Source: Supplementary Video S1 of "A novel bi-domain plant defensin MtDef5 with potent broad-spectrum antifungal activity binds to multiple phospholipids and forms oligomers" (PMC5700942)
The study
The authors characterise MtDef5, a small cationic defensin protein with two linked domains from the legume Medicago truncatula, and test how it acts on filamentous fungi, including Fusarium graminearum and Neurospora crassa.

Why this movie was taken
To follow fluorescently labelled MtDef5 on living F. graminearum conidia/germlings by time-lapse confocal microscopy. Red is MtDef5 tagged with DyLight550 (1.5 µM according to the methods); green is FM4-64, a membrane-selective dye, shown in false colour; overlap looks yellow to orange. Grey is the transmitted-light image. Single merged panel with blank grey side margins. One image every 3 min 30 s for 3 h 26 min; the clock at bottom left starts at zero, but the delay between adding the peptide and the first frame is not stated. Scale bar 5 µm (bottom left). The small colour bar at bottom right is a software time legend, not a marker. The last frame is black.

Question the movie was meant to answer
Where is the labelled defensin relative to the fungal cells and their membranes, and does its distribution, or the cells themselves, change over time?

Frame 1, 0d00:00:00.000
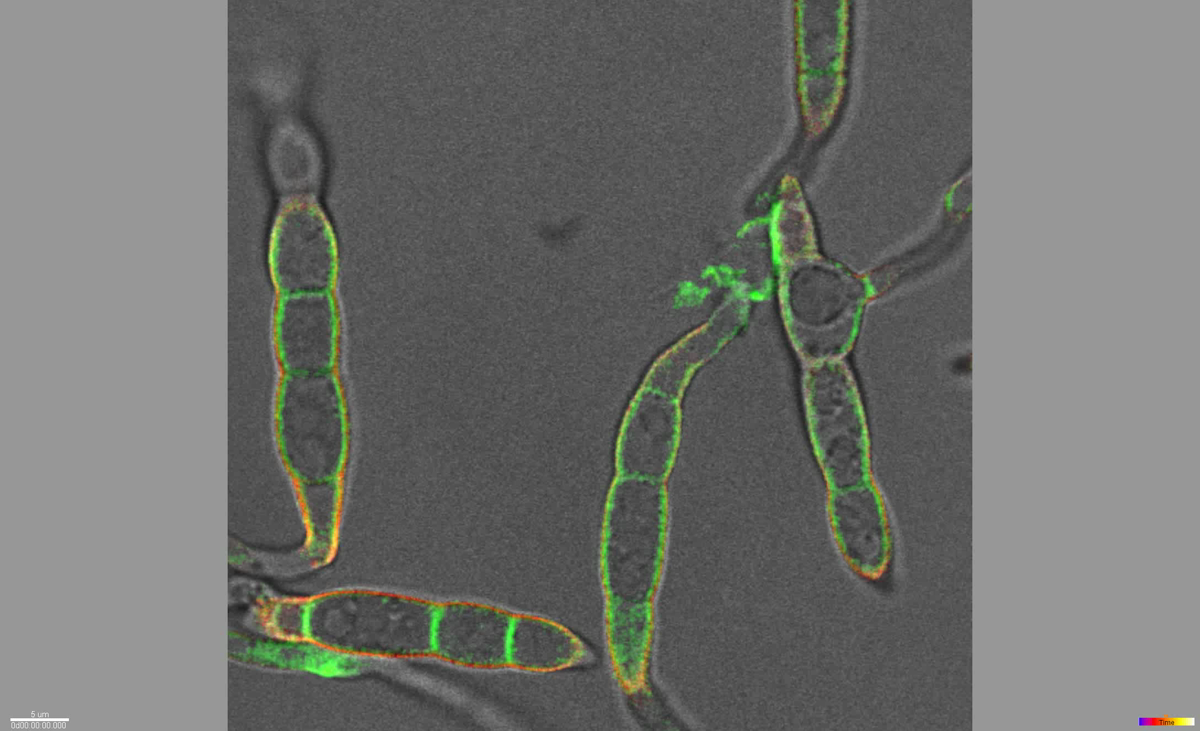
These are *Fusarium graminearum* macroconidia, chains of compartments divided by cross-walls (septa), some apparently bearing germ tubes. Each compartment has a plasma membrane beneath a wall of chitin, glucans and glycoproteins; in a healthy cell the membrane holds the ion gradients and turgor that drive germ-tube growth. MtDef5 is cationic, so it should be drawn to negative charges on the wall and, beyond it, to anionic membrane lipids. The experiment asks whether it stays at the surface or crosses into the cytoplasm, and what becomes of the cell.

At clock zero, an unknown time after peptide addition, MtDef5 already coats the cells. On the lower conidium it forms a thin rim outside the FM4-64-labelled membrane, consistent with wall binding, though overlap along the flanks means some may touch the membrane. The septa carry FM4-64 with little MtDef5, so the peptide has evidently not reached these internal partitions as readily as the dye. Binding is uneven, strongest at several tapered ends.

Most compartments have interiors nearly free of MtDef5 and intact outlines, so their membranes probably still exclude it. A few small end compartments show diffuse internal signal, perhaps already compromised or sectioned near their surface. FM4-64-positive material between two conidia may be membrane debris from a damaged cell.

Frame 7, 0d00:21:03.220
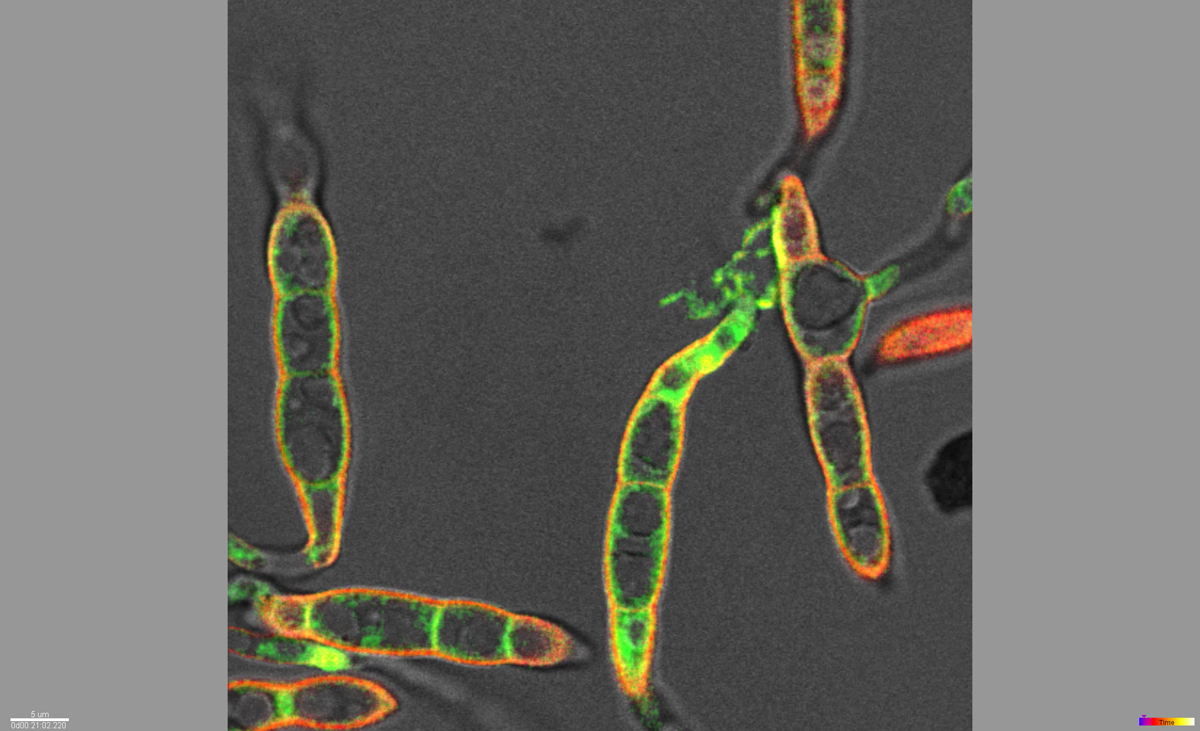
MtDef5 is accumulating on every conidium in place, and some compartments are losing the clean separation between surface and interior. The peptide coat thickens into a nearly continuous rim, as expected while a cationic protein keeps filling wall and membrane sites. It now also marks septa, most clearly in the central and right-hand conidia, while those of the lower conidium remain mainly FM4-64.

The fastest change is in the narrow end compartment of the central conidium. Almost empty at 3.5 min, by about 10 min it has filled with FM4-64 around dark, probably vacuolar spaces, with a patch of MtDef5 overlap. Endocytosis can carry FM4-64 inward, but such abrupt filling suggests a membrane breach; FM4-64 also floods *F. graminearum* conidia treated with other defensin-derived peptides (PMC12108439). The lower conidium's tip gains an MtDef5 haze too, but this tip is tilting out of the optical section, so the haze is probably wall cut at a slant rather than entry. The middle compartments beside it stay mostly clear.

Elsewhere, vacuole-like bodies stand out and FM4-64 becomes patchy inside, suggesting stress or endocytosis, though a focus shift could contribute. The uniformly labelled newcomer drifted in and may be sectioned through its wall.

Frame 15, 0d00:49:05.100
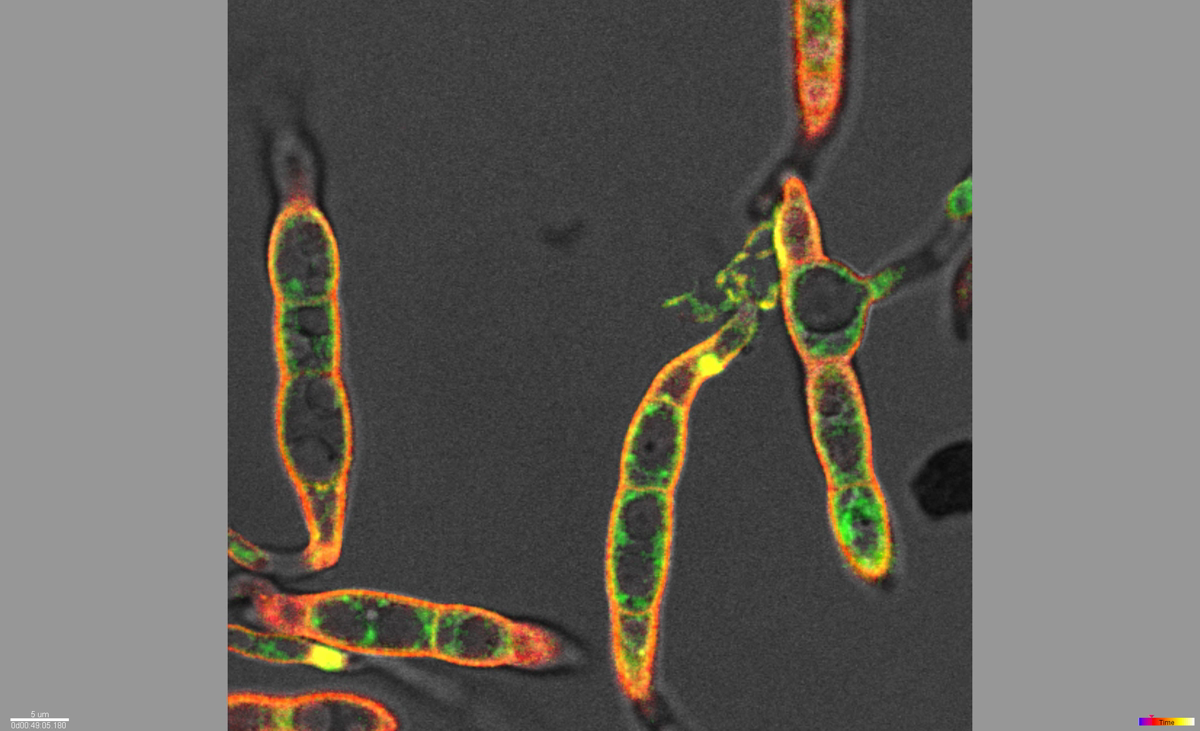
The conidia are failing one compartment at a time, often with FM4-64 entering well before MtDef5. The end compartment of the right-hand conidium is clear at 21 min, takes FM4-64 inside by 28 min and is densely labelled by about 39 min, while MtDef5 stays mainly at its rim. Its neighbour beyond the septum remains much emptier. The left conidium's second compartment starts the same way at the end of the interval, gaining internal FM4-64 around dark cavities between about 46 and 49 min. This is probably sudden permeabilisation exposing internal membranes to dye, though accelerated endocytosis is possible.

In the upper end of the central conidium, filling proves transient: diffuse FM4-64 fades by about 31 min, leaving a compact clump shared with MtDef5, perhaps collapsed membrane. Because FM4-64 rises elsewhere, general bleaching cannot explain this.

The left conidium's tapered basal compartment begins to gain MtDef5. The lower conidium's middle compartments hold FM4-64 patches but little peptide; its labelled tip is still tilting out of section. MtDef5 increasingly labels septa and the external strands; if these are membrane debris, that suggests direct lipid binding. No germ tube clearly lengthens.

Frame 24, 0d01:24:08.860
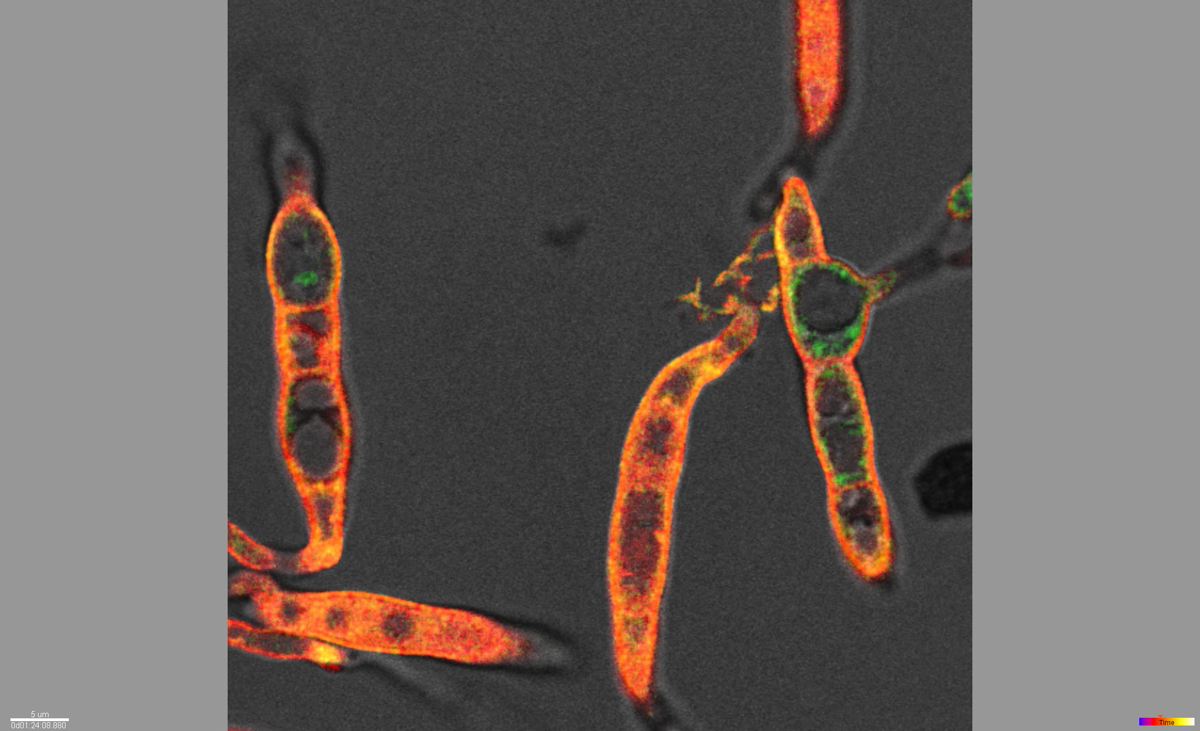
MtDef5 now floods whole compartments, and the plasma membrane seems to fail abruptly in several of them. In the lower conidium, the large middle compartment excludes the peptide at 56 min, is filling and has lost its discrete FM4-64 patches by about 60 min, and is full by 67 min. Its neighbour across the septum holds out until at least 70 min, so the septum, probably with a plugged pore, isolates the damage. The central conidium's two middle compartments follow between about 70 and 77 min and narrow by 5 to 7% in the same interval, as expected if a breached membrane lets osmolytes and turgor escape and the elastic wall recoils. Slow surface loading followed by sudden entry suggests a threshold of membrane damage. The walls persist; the round areas still excluding peptide may be vacuoles, nuclei or lipid bodies.

Failure is uneven. The left conidium's second compartment, dye-filled since about 49 min, loses that FM4-64 and takes up MtDef5 only by about 77 min, while the right-hand conidium's vacuolated compartment still excludes the peptide. That conidium's end compartment loses its dense FM4-64 and gains peptide only slowly, so dye filling can precede peptide entry by tens of minutes.

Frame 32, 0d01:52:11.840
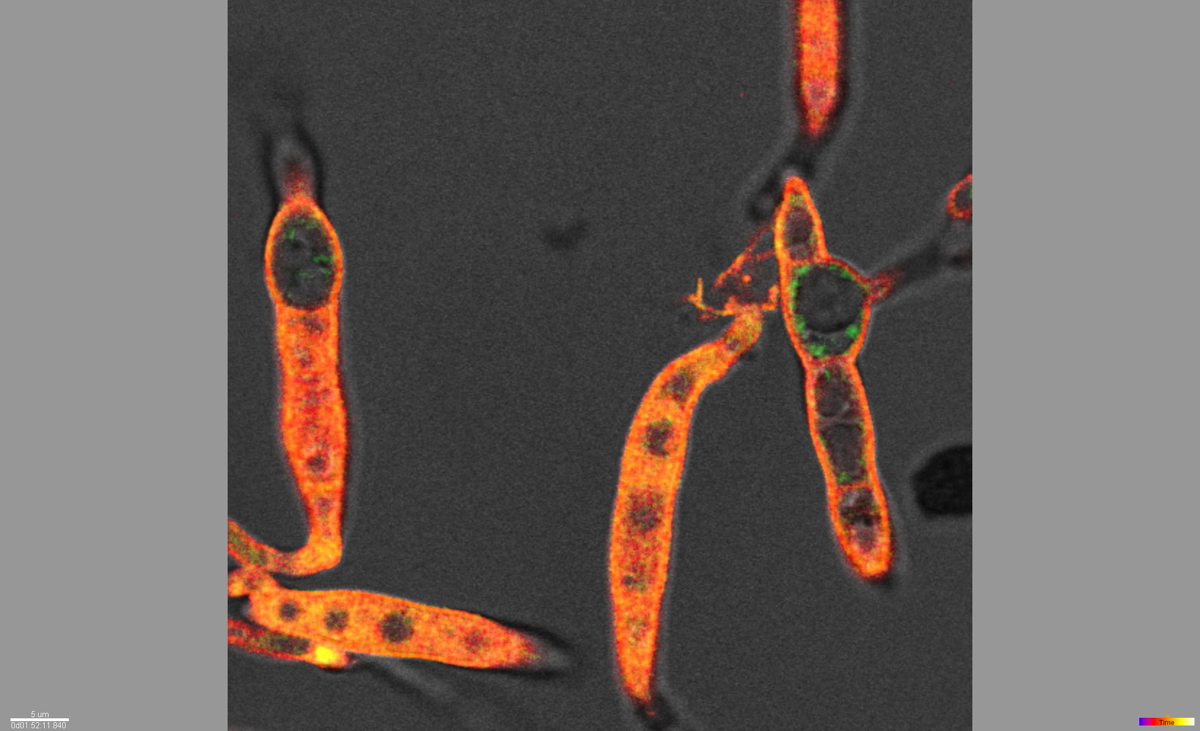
MtDef5 now appears to breach internal membranes as well as the plasma membrane. In the left conidium's third compartment, MtDef5 enters the thin cytoplasm around two large, probable vacuoles between about 88 and 95 min, as the FM4-64 patch there disappears, and keeps rising. The vacuoles still exclude both labels at about 105 min, but by 112 min they and the cavities in the second compartment are gone, leaving diffuse MtDef5 and a few small dark bodies. In the same interval the third compartment narrows by about 8%, from 5.9 to 5.5 µm, probably because vacuole rupture removes the last turgor and the wall recoils. A local focus change seems unlikely, because the end compartment beside them keeps its sharp rim and clear interior. Tonoplast rupture would release vacuolar hydrolases and ions, probably hastening death.

That end compartment has instead swollen, from about 6.0 µm at 49 min to 6.5 µm, and still rearranges its FM4-64 clumps, so its membrane probably holds turgor, perhaps against a weakened wall. The right-hand conidium's round compartment also keeps patchy cortical FM4-64. The flooded central and lower conidia gain FM4-64 overlap around persistent round bodies, as expected if the dye is reaching exposed internal membranes. The external strands keep gaining MtDef5 while their FM4-64 falls.

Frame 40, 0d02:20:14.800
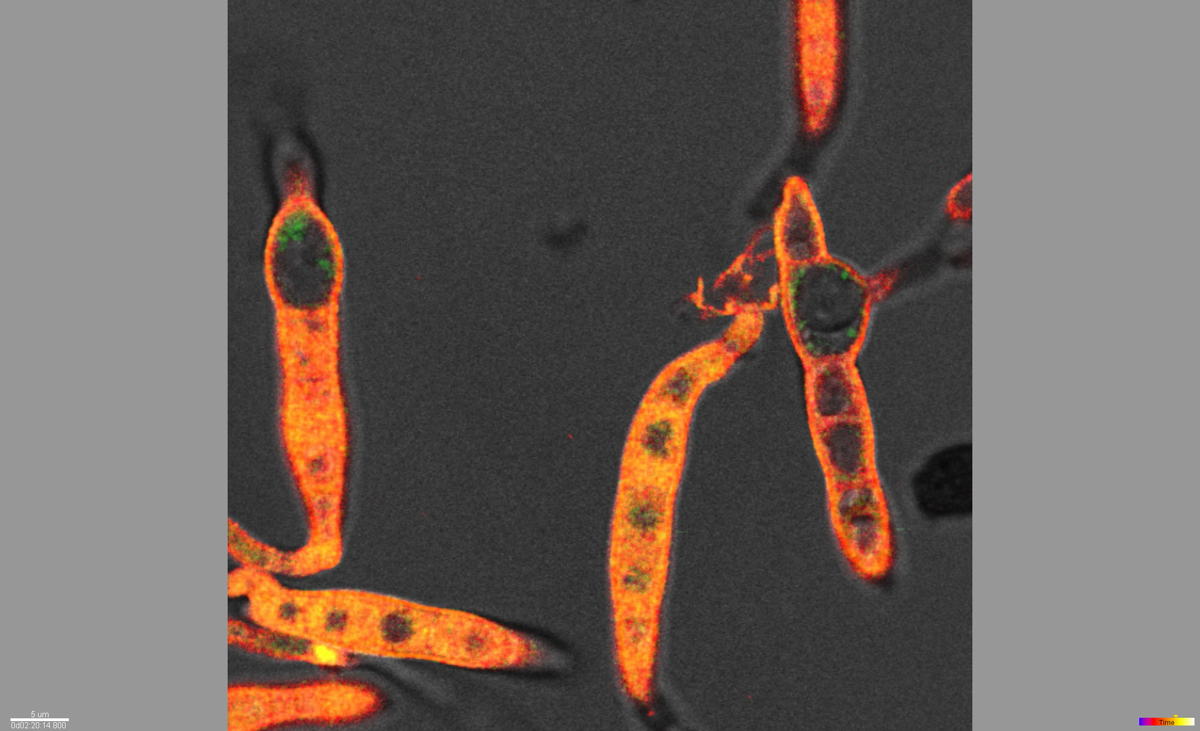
MtDef5 now seeps into the right-hand conidium's vacuolated compartment while its vacuoles still keep it out. The compartment just beyond the round one holds two large vacuoles separated by a thin band of cytoplasm. No septum divides them: early in the movie neither label marks a cross-wall there, though both mark the septum of the end compartment. Its FM4-64 patches dwindle and are nearly gone by about 123 to 130 min, lasting longest near the end-compartment septum. Over the same period MtDef5 rises steadily in the cytoplasm around and between the vacuoles, from barely detectable at 112 min. This is a leak over tens of minutes rather than the sudden flooding seen in other conidia, suggesting small or few membrane lesions. The vacuoles remain dark at 140 min, so tonoplast failure is evidently a separate, later step, if it comes at all.

Two compartments still hold out: the round one, whose cortical FM4-64 patches are dwindling, and the left conidium's end compartment, where they gather toward the tip. This probably reflects moving endosomal or vacuolar membranes.

In flooded compartments FM4-64 overlap increases. The central conidium's round bodies gain FM4-64 but little MtDef5; lipid-rich bodies could do this, whereas accessible nuclear DNA should probably attract a peptide that binds DNA in vitro (PMC5964164).

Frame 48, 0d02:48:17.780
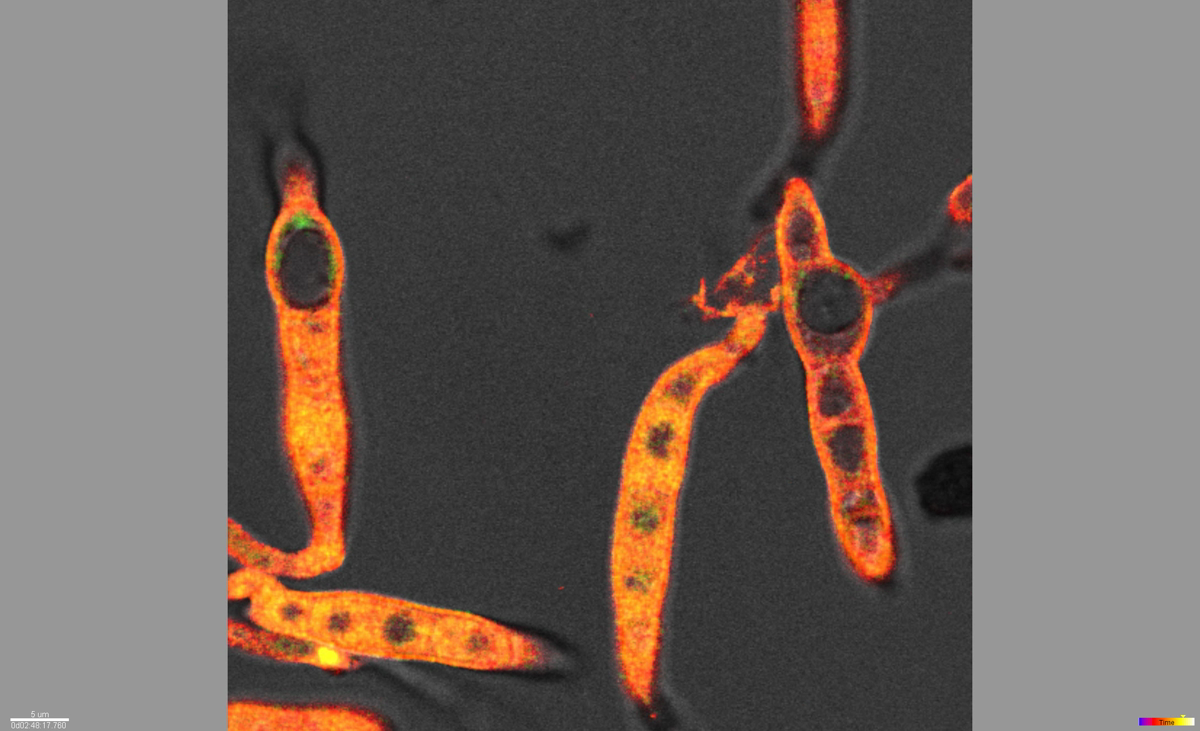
The right-hand conidium's round compartment now loses its plasma-membrane barrier slowly, leaving the left conidium's end compartment as the last holdout. In the round compartment, diffuse MtDef5 becomes clear in the crescent of cytoplasm beside the large vacuole between about 144 and 151 min, just as most of the cortical FM4-64 patches vanish, and it climbs steadily to 168 min while remaining far below the level in flooded compartments. Such partial entry suggests small or few membrane lesions, as in the vacuolated compartment next to it, where filling levels off by about 150 min.

The left conidium's end compartment still excludes MtDef5 and keeps FM4-64 along its flanks and tip, though the patches shrink. By 168 min its irregular dark interior has become one smooth oval, probably a rounded vacuole formed by fusion or swelling. Because the cytoplasm between this vacuole and the septum stays free of peptide, the rounding looks more like osmotic stress in a cell whose membrane still holds than a breach.

All these vacuoles still exclude MtDef5, including the two in the compartment breached about 40 min ago. Tonoplast rupture therefore does not follow on a fixed schedule. The flooded central and lower conidia barely change, suggesting their labelling is near a plateau.

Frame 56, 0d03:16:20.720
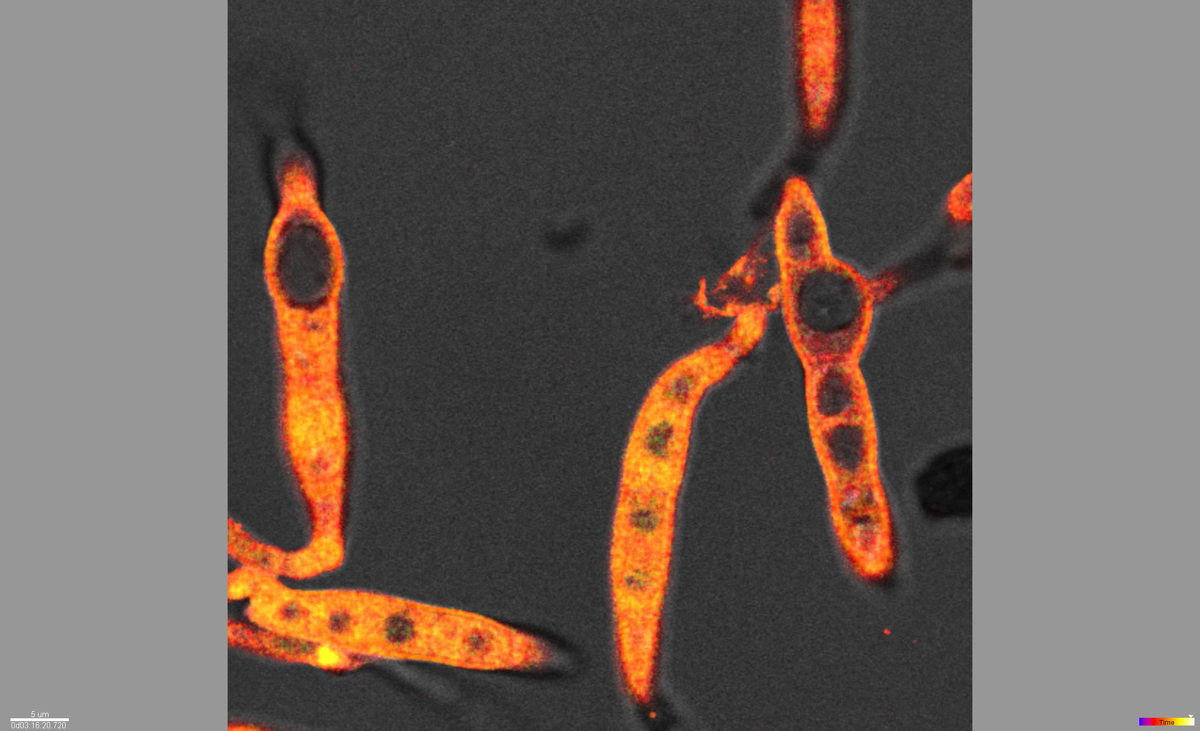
The left conidium's end compartment is losing its internal FM4-64 membranes but still keeps most MtDef5 out. Its separate FM4-64 patches shrink along the flanks first, while the tip patch persists until about 189 min; by 196 min it too is gone. In that last step the MtDef5 layer does not deepen, and the cytoplasm at the septal end and just beside the vacuole stays dark under a sharp tonoplast outline. The plasma membrane therefore probably still holds, and disappearance of the patches here comes before peptide entry. Endosomal membranes may be dispersing or losing dye, an early sign of failing membrane traffic.

The right-hand conidium's round compartment continues its leak: MtDef5 in the cytoplasmic crescent roughly doubles over the interval, although it remains below half the level of the flooded conidia, and no FM4-64 patches stand out any longer. Slow, sustained entry fits a membrane that is leaky rather than torn open.

The large vacuoles still exclude the peptide, so these tonoplasts evidently outlast the plasma membrane. Flooded conidia stay near their plateau with outlines intact and no visible growth, consistent with death inside persistent walls, although viability is not measured here.

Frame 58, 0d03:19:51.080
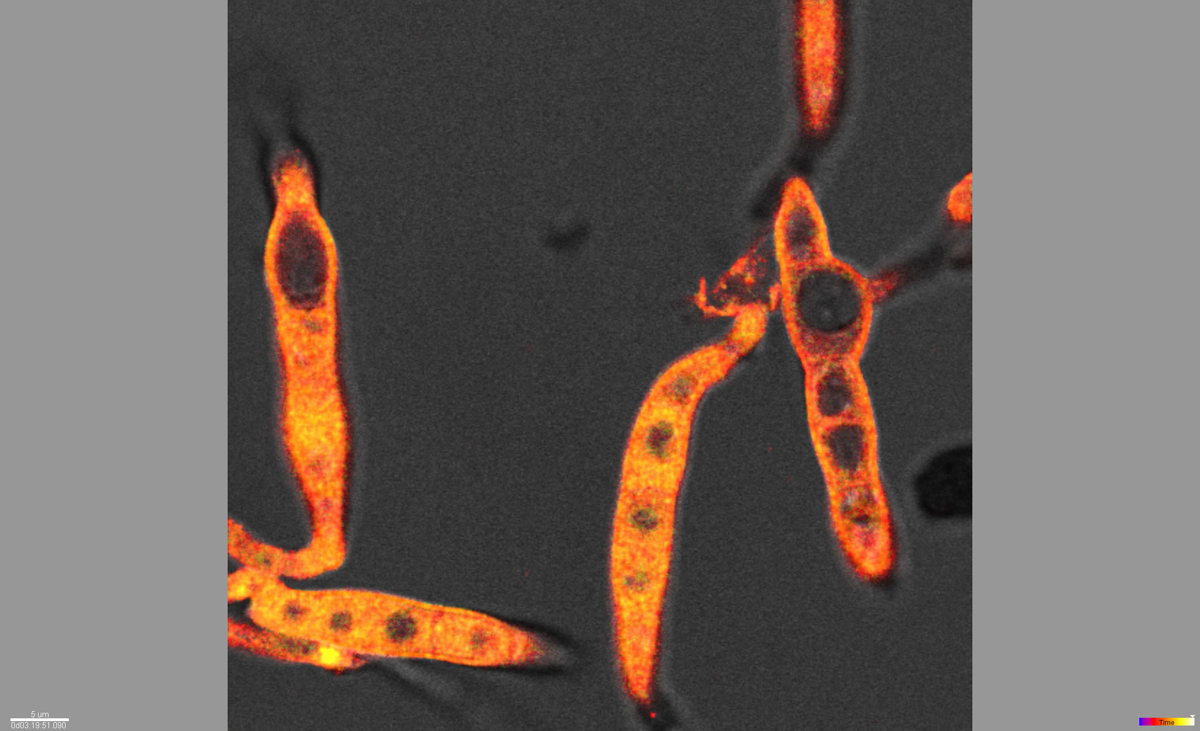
The left conidium's end compartment, the last holdout, now fails abruptly and appears to lose turgor. Within a single 3.5-min interval MtDef5 spreads from the rim through the tip cytoplasm and, as a haze, across the whole interior, where its signal rises about fivefold. At the same time the swollen part narrows by roughly 8%, from about 6.7 to 6.2 µm, and its tip draws back toward the neighbouring compartment. A breached membrane would let ions and other osmolytes escape, so the stretched, elastic wall probably recoils around the contents, as in the central and left-hand compartments that narrowed when their barriers failed. The vacuole's sharp outline toward the tip disappears too, so the tonoplast may be failing almost together with the plasma membrane. The tip also shifts sideways, so a slightly different optical section could add to the haze and exaggerate the narrowing, but the basal part of the conidium stays still.

This places the main breach after 196 min, following the loss of internal FM4-64 patches. The right-hand conidium's round compartment keeps its width and dark vacuole, so its slow leak has not produced visible collapse. The other flooded compartments barely change.

